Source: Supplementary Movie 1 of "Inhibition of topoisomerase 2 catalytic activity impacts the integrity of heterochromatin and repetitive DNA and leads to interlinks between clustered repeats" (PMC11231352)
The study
The authors ask what happens to the genome when the catalytic activity of topoisomerase 2 (Top2), an enzyme that untangles DNA, is blocked with the drug ICRF-193. They work mainly in mouse NIH3T3 fibroblasts, whose heterochromatin forms dense DNA clusters called chromocenters.

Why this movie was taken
It is the untreated (DMSO) control of a FRAP experiment; companion movies show drug-treated cells. A living NIH3T3 cell transiently overexpresses wild-type Top2α fused to YFP (green, marks the enzyme; there is no separate DNA stain). Part of the fluorescence is bleached with a laser, after three pre-bleach scans, and the signal is then followed. Confocal, ×40 oil objective, 37 °C, single panel; the bleached area is not marked in the frames shown. Methods give one scan per 500 ms, so 98 frames cover about 49 s; the printed clock (00:00:00 to 13:36:40) appears to be 1000 times too long. Scale bar 10 µm.

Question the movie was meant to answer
How mobile is Top2α in the nucleus of a cell not given the drug?

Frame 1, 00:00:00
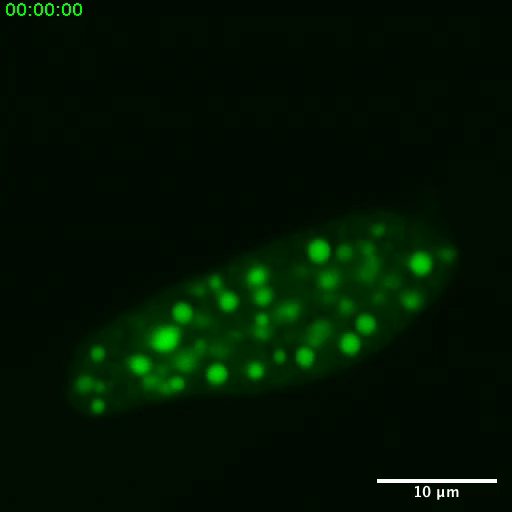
This is the interphase nucleus of a mouse fibroblast, in which Top2α-YFP is unevenly shared between a dilute nucleoplasmic pool and about thirty concentrated clusters. Top2α is a homodimer that cuts one DNA duplex, passes another through the gap and reseals the break, using ATP to close and reopen its clamp around DNA. Each cycle therefore lets the enzyme engage DNA, relieve a tangle or supercoil, and leave.

The round foci, mostly 1–2 µm across and scattered through the nucleus, are probably chromocenters, where pericentromeric satellite repeats from several chromosomes gather; without a DNA stain, their number, size and shape are the argument. Dimmer, blurred clusters may hold less enzyme or lie outside the focal plane. The smooth nuclear outline, the dark cytoplasm and the absence of condensed chromosomes fit an intact interphase nucleus that retains the enzyme. Overexpression may exaggerate the enrichment.

No bleached area is evident, so this is the starting distribution. A cluster could look this stable whether its molecules stay locked on DNA or are replaced every few seconds. Bleaching will separate these: mobile enzyme should carry fluorescence back in from elsewhere, whereas tightly held enzyme would leave the area dark.

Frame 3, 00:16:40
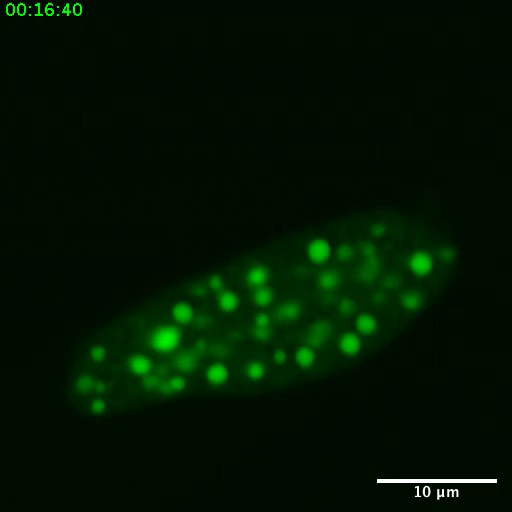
Top2α-YFP is at steady state across the nucleus, with no visible change over what is really about one second (three scans, matching the three planned before the bleach). Every cluster keeps its place, shape and relative brightness, and the nucleoplasmic pool stays equally dim. If molecules are exchanging, arrivals and departures at each cluster must therefore nearly balance.

The clusters' fixed positions fit DNA-anchored chromocenters: in other work, chromatin jiggles only a fraction of a micrometre over a second, too little to show here. This does not rule out other kinds of nuclear body, and it says nothing about how long one enzyme stays on DNA.

The scans themselves cause no obvious fading, and neither the nucleus nor the focus has shifted. A sudden local loss of signal in the next scans could therefore be attributed to the bleaching laser rather than to chromocenters moving or enzyme leaving.

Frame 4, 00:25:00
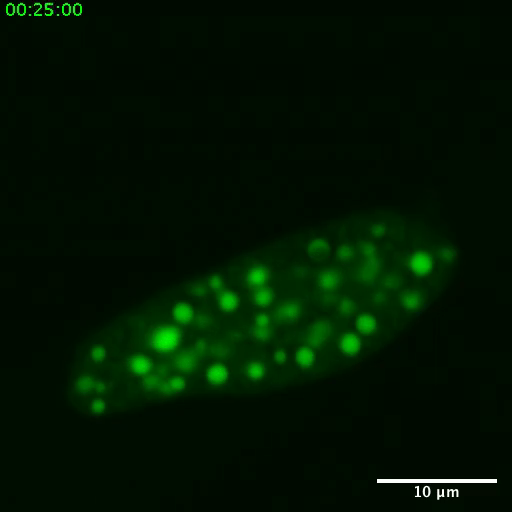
The laser has now bleached one Top2α-rich cluster, a large round one close to the nuclear edge, and so marked its resident enzyme. Its mean signal falls to about 38% of the pre-bleach value within one scan interval, really about half a second, while its outline stays in place. The YFP has been destroyed, but the enzyme is presumably still there and bound as before: bleaching darkens molecules without removing them.

The loss is uneven. The half facing the nuclear interior keeps about a quarter of its signal, whereas the outer half and a faint rim keep about half. The laser was probably centred off the cluster, because the darkening spills past its inner border: nucleoplasm within 1–2 µm loses about a tenth of its signal and the nearest small cluster about 7%. Some unbleached enzyme may already be entering, but one scan cannot show that. The other clusters keep their brightness.

This unevenness is useful. If Top2α moves within the cluster, the two halves should even out; if it exchanges with the nucleoplasm, the whole cluster should brighten, fed by a reservoir that the bleach has left largely intact.

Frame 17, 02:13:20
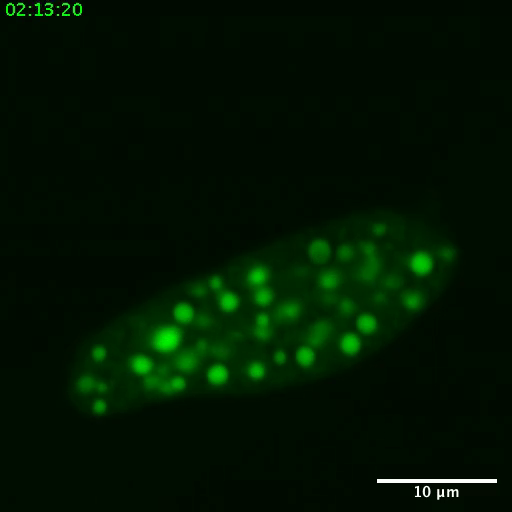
Unbleached Top2α is moving into the bleached cluster, so at least part of its enzyme is mobile. Over what is really about 6.5 seconds, the dark interior-facing half climbs from about a quarter to nearly half of its pre-bleach signal, yet it remains visibly darker than the outer half. Movement within the cluster may help to erase the contrast, but mixing alone should have dimmed the outer half and left the mean unchanged. Instead the outer half gains slightly, from about 56% to 62%, and the whole cluster rises from 38% to 53%, so enzyme is probably arriving from the nucleoplasm, with bleached molecules leaving. Some spontaneous YFP recovery cannot be excluded.

A freely diffusing nuclear protein would typically cross a cluster this size within about a second. The slower filling suggests that Top2α repeatedly binds and releases DNA, as expected when ATP-driven cycles reopen its clamp, though the frames do not show catalysis itself.

The cluster keeps its outline and stays dimmer than similar-sized clusters, so exchange is incomplete; only about a quarter of the lost signal has returned. Whether the remainder is slow or immobile needs longer observation. Other clusters change by only about 1%, consistent with a large reservoir.

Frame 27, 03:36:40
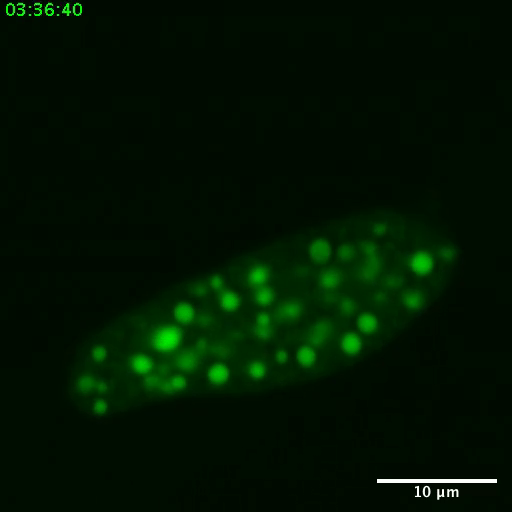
Top2α keeps exchanging at the bleached cluster, now about 11.5 real seconds after the bleach, and its two halves look nearly alike. The cluster's raw signal rises only from about 53% to 57% of its pre-bleach value, but part of the gain is hidden. From about 10 seconds into the recording the unbleached clusters and the nucleoplasm dim together by about 5%, without changing size. A loss shared everywhere is not enzyme moving between compartments; it probably reflects scan fading or a fall in excitation. Relative to the unbleached clusters, the bleached one has climbed from about 53% to 61%.

Most of this gain is in the darker half, as expected if mixing inside the cluster helps, but mixing cannot raise the cluster's mean. This strengthens the case that unbleached enzyme is entering from the nucleoplasm as bleached enzyme leaves. A focus shift is an unlikely source of the gain, since no neighbouring cluster brightens with it.

Slowing alone does not reveal a second, tightly bound population: as bleached molecules are replaced, even one uniformly exchanging pool recovers ever more slowly. The cluster's unchanged size and place suggest that its DNA scaffold persists while enzyme molecules turn over.

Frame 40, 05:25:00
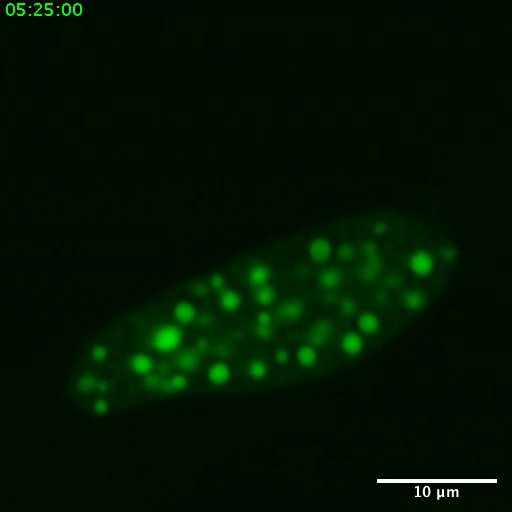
Top2α exchange at the bleached cluster is still replacing bleached enzyme, more slowly than at first: over these 6.5 real seconds, to about 18 seconds after the bleach, the cluster brightens from about 57% to 61% of its pre-bleach signal and becomes almost uniform. The unbleached clusters dim by a further 5% or so in the same time. Corrected for that shared loss, the bleached cluster rises from about 61% to 69%, which means roughly half of the signal removed by the laser has now been restored.

Both halves gain together and no bright rim advances inward during this phase. Enzyme inside the cluster is therefore probably redistributing faster than the remaining bleached molecules are replaced. That would fit a limit set by slow release from DNA, though slow passage across the cluster boundary could look the same.

The cluster remains dimmer than comparable neighbours. Bleached YFP spread through the reservoir explains little of this, because the laser removed only about 2–3% of the nucleus's signal. Since the corrected signal is clearly still climbing, the remaining dark molecules cannot be called immobile. The cluster keeps its size and its place among its neighbours, so its scaffold is still outlasting the enzyme's turnover.

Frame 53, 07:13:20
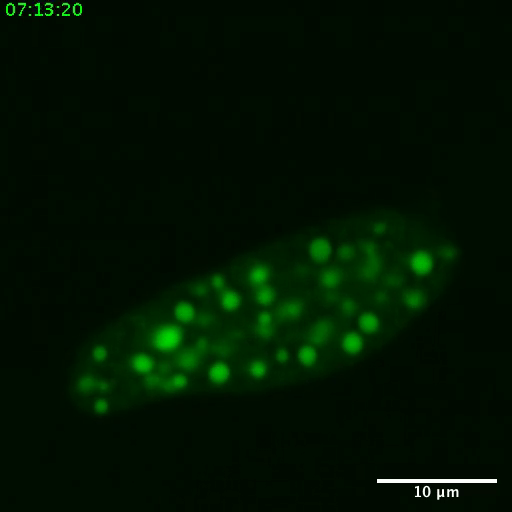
Top2α exchange at the bleached cluster continues at a lower rate. Over these 6.5 real seconds, to about 24.5 seconds after the bleach, the evenly filled cluster rises from about 61% to 63% of its pre-bleach signal, a small gain but several times the scatter between scans. The unbleached clusters lose about 2% in the same interval, so the real replacement is larger: relative to them, the cluster moves from about 69% to 73%.

Molecules that release DNA quickly have probably been largely replaced already, so bleached and unbleached enzyme now leave and enter in more nearly equal proportions, and each second adds less. The remaining deficit probably reflects Top2α that stays on DNA for tens of seconds, whether in catalysis, in a closed clamp or through other chromatin contacts; the frames cannot tell these apart. Repeated rebinding inside a dense cluster could also delay escape without any single long binding event.

Clusters differ in enzyme content, so this cluster's own pre-bleach signal is the proper reference for sizing that share. The other clusters keep their arrangement, so chromatin movement does not obviously explain the slowdown.

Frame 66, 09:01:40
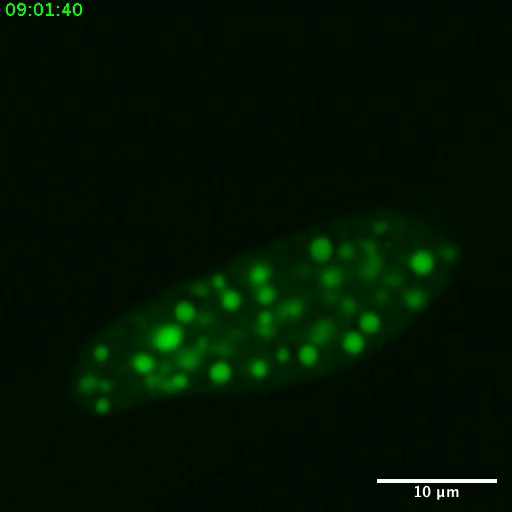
Top2α at the bleached cluster is still being replaced, slowly. Over these 6.5 real seconds, to about 31 seconds after the bleach, the evenly filled cluster gains nearly two percentage points, from about 63% to 65% of its pre-bleach signal, while the unbleached clusters lose about 2%. Relative to them it rises from about 73% to 77%. The raw signal looks almost flat because the arrival of fluorescent enzyme is partly offset by this nucleus-wide fading, so it is not a true plateau.

The corrected gain is now about half a percentage point per second, against more than two in the first seconds. Such slowing fits enzyme with a range of binding times, but a single exchanging pool also slows as it fills. What the persistent rise does show is that part of the enzyme still dark at 25 seconds was able to leave within the next few seconds.

The clusters keep their spacing while the whole nucleus shifts by only about 0.1 µm, so they are not visibly rearranging. The enzyme's turnover leaves this chromatin-scale arrangement intact.

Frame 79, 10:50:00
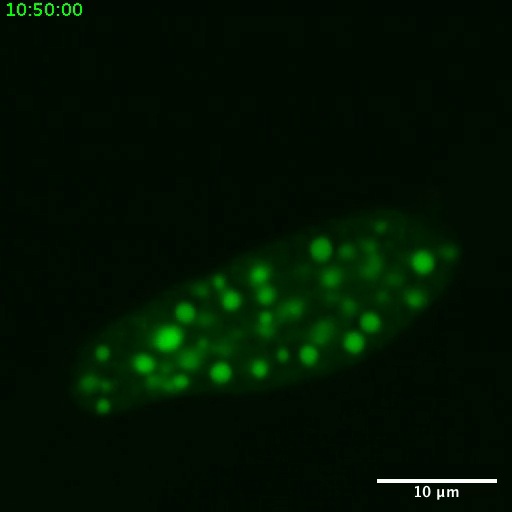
Top2α at the bleached cluster continues its slow exchange: across these 6.5 real seconds, to about 37.5 seconds after the bleach, the cluster rises from about 65% to 67% of its pre-bleach signal. The unbleached clusters fade by a further 2% or so, and relative to them the cluster climbs from about 77% to 80%. About two-thirds of the signal removed by the laser has therefore returned. The cluster's two halves now differ by little more than they did before the bleach, so the remaining deficit is shared throughout its interior.

This evenness fits enzyme that moves within the cluster between binding events, while net replacement is limited by how often molecules release DNA and escape. The corrected rate is only slightly lower than in the preceding interval, so there is no sign yet of a ceiling. A slow fraction is plausible, but a permanently held one would require the corrected recovery to stop short of the pre-bleach level, and it has not stopped.

The clusters keep their arrangement, with shifts of no more than about 0.1 µm, most evident at one nuclear end, so the chromatin scaffold remains stable on this timescale.

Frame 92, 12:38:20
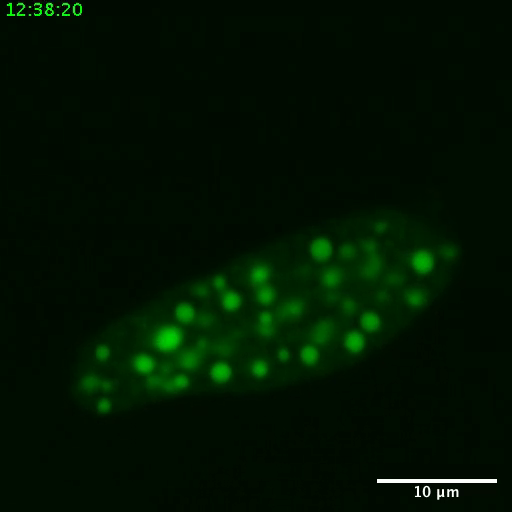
Top2α at the bleached cluster is still gaining fluorescent molecules through these 6.5 real seconds, to about 44 seconds after the bleach, but the raw signal barely shows it. The evenly filled cluster edges up by about one percentage point, to about 68% of its pre-bleach signal, while the unbleached clusters fade by another 2%. Relative to them it rises from about 80% to 82%. Roughly a third of this corrected recovery had occurred by 6.5 seconds after the bleach and the rest came more slowly, so much of the enzyme in this untreated cell is mobile, but on a scale that extends to tens of seconds.

Even complete exchange should leave this cluster slightly below its pre-bleach signal, because the laser permanently removed some YFP from the shared pool. That loss is only about 2–3% of the nucleus's signal, too little to account for the present shortfall. The shortfall therefore reflects enzyme not yet replaced, which may be slow rather than permanently held.

The clusters keep their arrangement apart from shifts of about 0.1 µm or less, so the probable chromocenter scaffold remains far more stable than the enzyme's residence on it.

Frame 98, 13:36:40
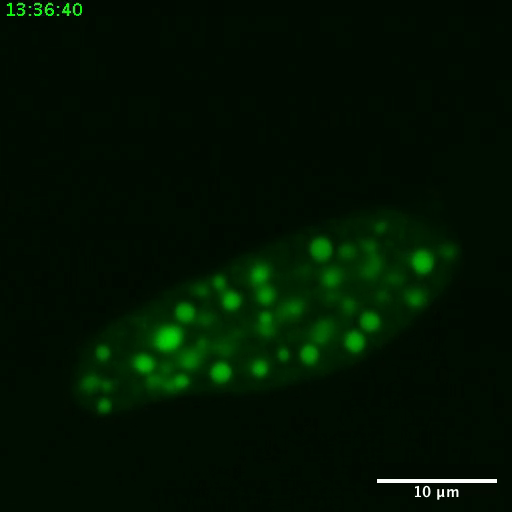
Top2α at the bleached cluster gains only marginally over these last 3.5 real seconds, to about 47.5 seconds after the bleach, too short a stretch to tell slow exchange from a halt. The cluster stays evenly filled at about 68% of its pre-bleach signal. The unbleached clusters have meanwhile lost almost a fifth of theirs since the start, and corrected for that loss the cluster stands at about 83%. Its neighbours hold their relative positions.

For the movie's question, the answer in this untreated cell is that much of the Top2α is mobile. Roughly three-quarters of the signal removed by the laser returned within 47.5 seconds, half of it in the first 19 or so, to a cluster that itself stayed in place, probably because enzyme repeatedly binds and releases DNA. No ceiling has been reached, so the movie does not fix an immobile share.

The control matters because, in other work, ICRF-193 blocks ATP hydrolysis and traps Top2 as a closed clamp around DNA [PMC7508362]. If clamp reopening normally permits this turnover, the drug should slow or reduce recovery; this movie cannot test that, and one overexpressing cell gives no measure of variation.

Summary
Top2α-YFP stays concentrated in thirty or more clusters, probably chromocenters, while individual molecules move through them. The enzyme is thought to clamp DNA, pass one duplex through another, then reopen and leave; this can keep a cluster constant while its molecules are replaced. Times here are real seconds, the printed clock divided by 1000. The distribution was steady until the laser, aimed off-centre, cut one large cluster to about 38% of its signal at 1.5 s (00:25:00). The cluster then brightened throughout, to about 53% at 8 s, 61% at 19.5 s and 68% at 48.5 s, and its darker half became nearly even with the other by about 13 s.

From about 10 s, unbleached clusters and nucleoplasm dimmed together, by 18% on average at the end, without changing size. This is probably scan fading or falling excitation rather than enzyme leaving, and it makes the late recovery look flatter than it was. Corrected with the unbleached clusters, the signal reached about 69% at 19.5 s, 80% at 39 s and 83% at the end, still rising slowly.

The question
Much of the Top2α in this untreated nucleus is mobile, exchanging over seconds to tens of seconds. About three-quarters of the bleached signal returned by the end (65–85%, depending on the unbleached cluster used for correction), half of it within about 19 s of the bleach. Frames 02:13:20, 05:25:00 and 10:50:00 show the cluster refilling in place. At 00:00:00 it matched the large round cluster near the closest nuclear tip; at 13:36:40 it has about four-fifths of that cluster's signal. Slow exchange probably explains most of this gap, since the laser removed only 2–3% of the nuclear YFP. No plateau was reached, so the movie does not fix an immobile fraction.

The companion movies support the reading. In the ICRF-193-treated cell only about a sixth of the bleached signal returned and a sharp unbleached crescent persisted to the end; in the cell also pre-treated with the SUMO inhibitor, only a few per cent returned. In those cells spontaneous YFP recovery must therefore be small. In other work on the sister enzyme TOP2B, measured in nucleoplasm, the related drug ICRF-187 cut the mobile fraction from 0.86 to 0.20 [PMC9712534]. Each condition here is one overexpressing cell with its own bleach depth, so many cells are needed.

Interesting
1. The bleached cluster's two halves were still clearly unequal at 8 s, so Top2α may cross its interior slowly, through repeated binding or crowding. The crescent that stayed sharp in the drug-treated cell suggests that clamp reopening permits this internal movement. Confidence is moderate, because outside exchange also erases the contrast. Deliberate half-cluster bleaching, with wild-type and DNA-binding-deficient enzyme, would separate the two.

2. The nucleus drifts by about 0.3 µm, and clusters at one end move farther (about 0.5 µm) than those at the other (0.2–0.4 µm), so the ends come about 0.2 µm closer, mostly in the second half. Cytoskeletal forces might deform the nucleus and its chromatin together. Confidence is moderate for the displacement but low for the cause, since tilt could mimic it. Three-dimensional tracking with a lamina marker, with and without actin inhibition, would test this.

3. Clusters of similar size differ in Top2α signal, perhaps through satellite content, compaction or binding-site access. Confidence is low, because focal depth also changes brightness. Three-dimensional imaging with a DNA stain and satellite label, in cells with endogenously tagged Top2α, would test this and reveal any overexpression artefact.

